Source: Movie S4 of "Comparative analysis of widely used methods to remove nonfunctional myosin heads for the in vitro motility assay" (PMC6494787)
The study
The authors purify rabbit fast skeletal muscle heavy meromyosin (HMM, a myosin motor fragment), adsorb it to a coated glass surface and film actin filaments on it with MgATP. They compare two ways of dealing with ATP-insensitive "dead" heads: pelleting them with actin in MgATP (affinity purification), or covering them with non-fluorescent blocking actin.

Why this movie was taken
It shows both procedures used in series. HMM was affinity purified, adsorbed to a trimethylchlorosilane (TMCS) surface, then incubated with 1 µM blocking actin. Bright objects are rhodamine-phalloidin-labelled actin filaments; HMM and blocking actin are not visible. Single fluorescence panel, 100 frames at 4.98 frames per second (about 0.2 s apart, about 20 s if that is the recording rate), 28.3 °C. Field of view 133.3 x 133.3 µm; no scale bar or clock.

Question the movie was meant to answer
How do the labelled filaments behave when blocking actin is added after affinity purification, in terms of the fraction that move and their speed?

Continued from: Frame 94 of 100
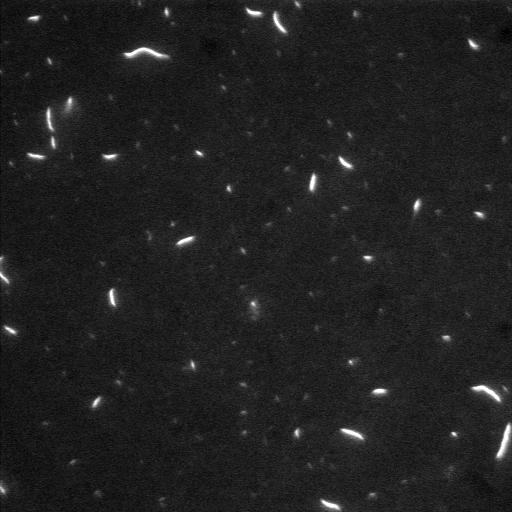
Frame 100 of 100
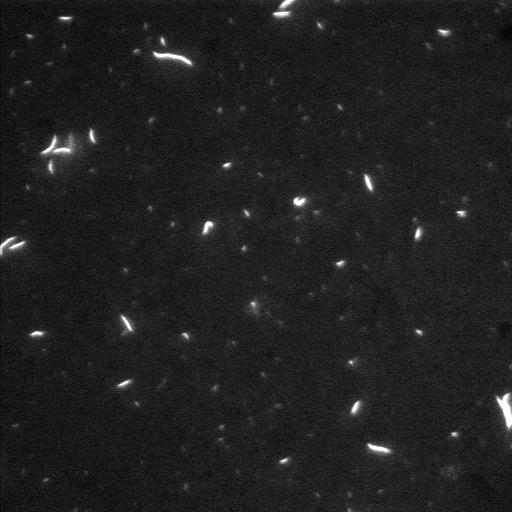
HMM ends the movie still driving nearly every resolved filament, with clear gliders, long or short, covering about 7 µm in 1.2 s. Over about 20 s there is no obvious slowing or build-up of stalls, so active heads dominate and remaining dead-head drag is small.

Contacts again stay passable. At upper left a fragment slides through a filament crossing its path and emerges beyond it, while another filament still touches that filament's rear. At the right edge two filaments overlap side by side but keep moving in opposite directions. Two short filaments near the centre finish as a hook and a tight C, too late to separate a turn from a brief catch.

The blurred upper-left filament becomes a faint streak along its whole length, as if most of it has lifted out of focus. Yet it holds the same straight course and shifts some 9 µm, slightly faster than its neighbours. Free diffusion would not do that, so a few heads probably still carry it, though it may be close to letting go.

Fixed specks persist. Motility thus survives both treatments, but whether blocking improved on purification needs the purified-only control.

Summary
Surface-bound rabbit HMM pushes actin filaments as its heads cycle through ATP binding, release, rebinding and force production. By about 1.4 s nearly every resolved filament was gliding at roughly 6 µm/s, in directions set by its own polarity. Leading tips chose the route, and bodies followed round bends that stayed in place.

Two filaments were severed. One split within the first 1.4 s; another at upper right crumpled from about 4.4 s and had parted by about 7 s into pieces that together carry the parent's signal. All pieces kept moving. From about 2.8 s a short filament ran round a circle about 2 µm across, once every 1.2 s, and probably left at full speed by about 7–8 s. Other filaments zigzagged, folded or knotted, but those followed long enough reopened, often within 0.2–0.8 s.

Two filaments about 2 µm long were truly held. One at the lower-left edge stopped for about 2.8 s and one at the top for about 5.4 s (to about 10 s). Both swivelled in place, then slid off at nearly 6 µm/s. Filaments crossed or deflected one another and moved on, as in the head-on meeting at about 11–12 s. Near 20 s one filament lifted out of focus but kept its course. Speed showed no decline, and a few specks stayed fixed throughout.

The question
After affinity purification plus blocking actin, nearly all clearly resolved filaments move, at a median of about 6.0 µm/s that holds from frames 1–8 to frames 94–100. Slowdowns were local, but not all were brief: the two held filaments (frames 6–20 and 24–51) and two bright specks that never move show that some immobile actin remains. What holds them is not visible.

The paper's companion movies allow a rough comparison, one field each. Before either treatment (Movie S1) most objects, largely very short fragments, were stationary. After purification alone (S2) nearly all filaments already moved, at about 5.7–5.8 µm/s, so adding blocking actin here brought no obvious gain in fraction or speed. Blocking actin without purification (S3) also left few stationary filaments, and they ran faster, about 9.5 µm/s. Blocking therefore does not prevent sliding, but after purification it did not restore that speed. Separate protein batches could explain the difference, so this needs the paper's replicates.

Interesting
1. Short filaments can be pinned at one point for seconds, swivel, and then leave at full speed (frames 6–21 and 24–53). Residual dead heads, unlabelled blocking actin or surface defects could each do this. I am confident of the holds, not the cause. Labelling blocking actin in a second colour and mapping where holds recur would test it.

2. A short filament circles about 2 µm across at near free speed from its first turn (frames 15–31). Heads may bend actin this tightly without losing drive, or a loose tether may guide it. The filament leaving the later overlap matches it in size and brightness, so escape is likely. Faster imaging with polarity-marked filaments, at several HMM densities, could separate these.

3. Filaments from about 3 to 12 µm glide at similar speeds, about 5.8 to 6.2 µm/s, and cross with little delay. This suggests that enough heads hold even short filaments, and that flexible HMM lets one ride over another. The long holds fell on the shortest, about 2 µm, where fewer heads can pull. Tracking holds and speed against length at falling HMM density, and measuring height at crossings, would test both.

